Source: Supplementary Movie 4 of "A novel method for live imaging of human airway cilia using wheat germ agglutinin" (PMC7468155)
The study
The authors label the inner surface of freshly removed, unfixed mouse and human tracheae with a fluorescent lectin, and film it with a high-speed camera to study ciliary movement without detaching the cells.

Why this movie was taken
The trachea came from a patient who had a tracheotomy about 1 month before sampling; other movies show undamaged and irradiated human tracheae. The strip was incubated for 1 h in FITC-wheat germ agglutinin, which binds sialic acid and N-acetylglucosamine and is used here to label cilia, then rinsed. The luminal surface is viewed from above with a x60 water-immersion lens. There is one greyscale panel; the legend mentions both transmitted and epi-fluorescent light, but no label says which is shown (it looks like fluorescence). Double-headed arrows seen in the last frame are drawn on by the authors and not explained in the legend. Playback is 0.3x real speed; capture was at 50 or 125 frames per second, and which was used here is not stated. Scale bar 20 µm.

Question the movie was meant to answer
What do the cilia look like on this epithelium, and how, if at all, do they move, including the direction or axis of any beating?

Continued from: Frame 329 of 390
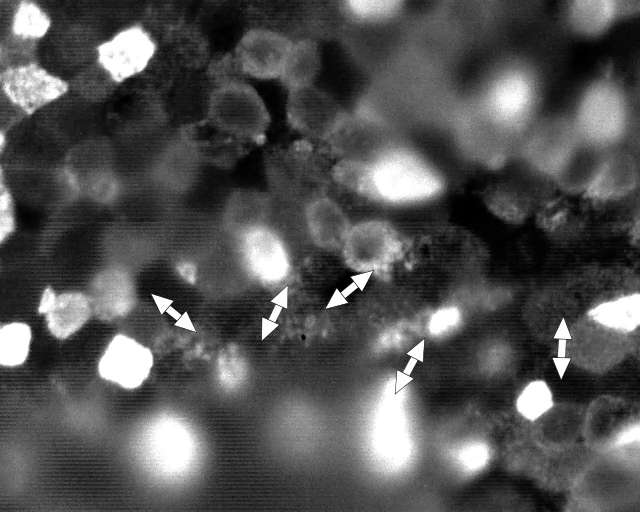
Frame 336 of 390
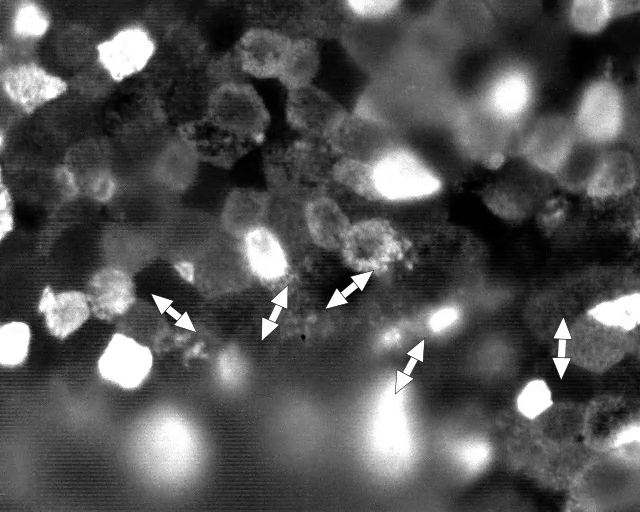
The epithelium is refocused progressively over about 0.06–0.14 s if every captured frame is shown, roughly half a cycle of the patch between the second and third arrows. That patch rearranges its clump and strands, but stroke and focus cannot be separated here. The central rounded cell and those above and left of it change from WGA-positive rims to granular faces, as domed cells would when the plane moves to their apical caps.

The tuft right of centre again draws from slanted streaks into a compact, ring-like cluster without swinging back. It made the same change when these caps came into focus in the first pass, so depth explains its shape better than ciliary bending.

Beside the leftmost arrow, the fuzzy patch sharpens into short, branched streaks near the bright polygonal cell. These are the streaks that stayed still for longer before the arrows appeared, so they are probably mucus or immotile cilia. The beating seen there earlier came from fainter material just above them.

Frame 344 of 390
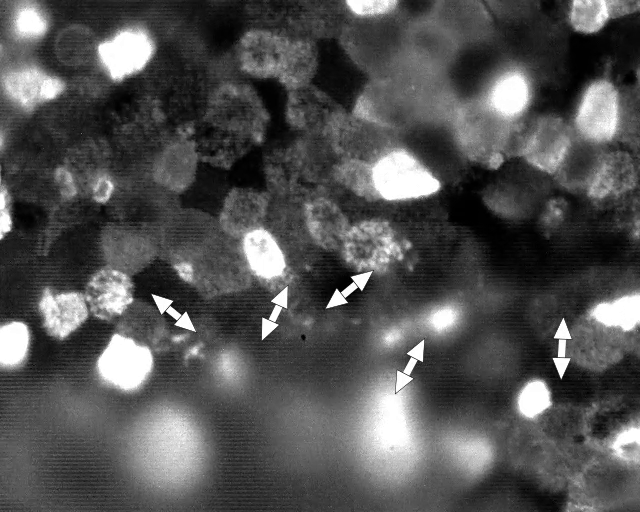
The epithelium's domed cells are refocused in one step about midway through. WGA-positive granules now cover most of the face of the central rounded cell and of the larger one above and left of it, and the rounded cell above the bright polygonal cell resolves into separate clumps, while the speckled cell lower down stays blurred. The plane has probably reached the apical caps. In the patch between the second and third arrows the spiky layer fades, leaving the thin bright strands that lie above it. One strand shifts by about a micrometre, but the focus step and the short interval hide whether this is a stroke.

Beside the leftmost arrow, the streaks sharpen into a small fork and then hold their angles. They are the same structures that stayed still in the first pass, so matted or arrested cilia and mucus strands remain possible for them. Only about 0.06–0.16 s passes if all captured frames are shown, about half a beat of the motile patch.

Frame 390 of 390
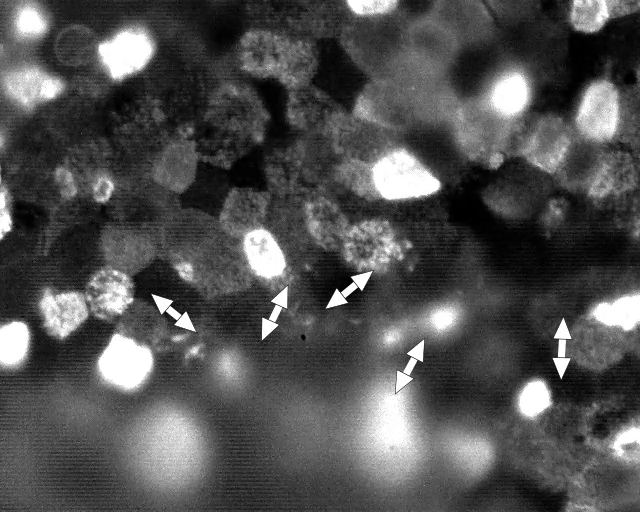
Cilia keep beating in a few patches to the end of the movie, over about 0.4–0.9 s if every captured frame is shown. Between the second and third arrows, strands swing about 1 µm and return for about three cycles, each about 14 frames long, close to the slant of the two arrows. Fainter material beside the leftmost arrow oscillates a little faster, along an axis leaning the opposite way, as that arrow does. Material a few micrometres from the rightmost arrow also repeats, about every 11–12 frames. Here the arrows agree with measured movement for the left and central patches; the axis is less certain for the right one.

Focus holds steady, and the clumped cell, the granules on the central rounded cell and the branched streaks near the leftmost arrow stay still. They are probably mucus, glycocalyx, microvilli or immotile cilia.

The frames from 241 onward repeat frames 1 to 150, so they are not independent evidence.

Overall, this field keeps sparse motile cilia. They beat weakly, each patch at its own rate and on its own axis, which would propel mucus poorly.

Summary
In healthy trachea, multiciliated cells use axonemal dynein to beat along a shared axis and carry mucus from goblet cells toward the larynx. About a month after tracheotomy, this field shows no continuous ciliary carpet. WGA instead marks scattered, intensely labelled cells (probably mucin-filled), rounded cells with rims or granular faces, broad stippled cells, and small patches of fine strands. A few of these patches beat, while almost everything else stays still.

From frames 1 to 104 the whole sheet rocks by up to about 0.7 µm as focus moves from the rims of domed cells to their granular caps. From 104 to 204 focus is nearly steady, for about 0.8–2 s if every captured frame is shown, and strands between the oval bright cell and the central rounded cell swing about 1 µm, once every 14 frames. At 205 arrows appear. Frames 205–240 are a slightly earlier stretch of the same recording, and frames 241–390 repeat frames 1–150, leaving about 1.9–4.8 s of independent recording. I saw no mucin release, and the rim-to-granule changes are best explained by depth.

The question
The movie answers this largely. Motile cilia persist, but in a few patches a few micrometres across, with strokes of about 1 µm. In the authors' undamaged human trachea, beating covers about half the field and sweeps several micrometres. The patches repeat every 11–15 frames, about 3–5 beats per second at 50 frames per second or 8–12 at 125. The capture rate is not stated, so slowing cannot be judged; newly tracheotomised patients averaged about 4 Hz with cold-air nebulisation and 6 Hz with heated humidification (PMC5698730). The beating is back and forth. Its axis agrees with the authors' arrows for the central patch and for the left one, which lean opposite ways; other axes are less certain. Streaks beside the bright polygonal cell and granules on rounded cells do not move (frames 104–204), and WGA cannot tell whether they are arrested cilia, microvilli or mucus.

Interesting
1. Neighbouring patches beat at different rates and on axes that differ by tens of degrees (frames 104–204). Sparse cilia may have lost the coupling and planar polarity needed to move mucus, or be newly regrown and not yet aligned. Confidence is high that rates differ, moderate for the axes, low for the cause. Bead tracking and basal-foot and VANGL1 mapping against undamaged trachea would test it.

2. Rounded cells 7–10 µm across have beaded, motionless apical caps (frame 204). They could be injured cells, or cells regrowing microvilli or cilia. Confidence is high for the texture and stillness, low for identity. Acetylated tubulin, ezrin and FOXJ1 staining, with scanning electron microscopy, would separate these.

3. Neighbouring cells differ greatly in WGA binding: saturated, faintly stippled or nearly dark. This could reflect mucin stores, glycocalyx differences or lectin entering damaged cells, and broad stippled cells might be spreading during repair. Confidence is high for the contrast, low for the cause. MUC5AC, KRT5 and KRT13 staining, a viability dye and sialidase treatment would test this.

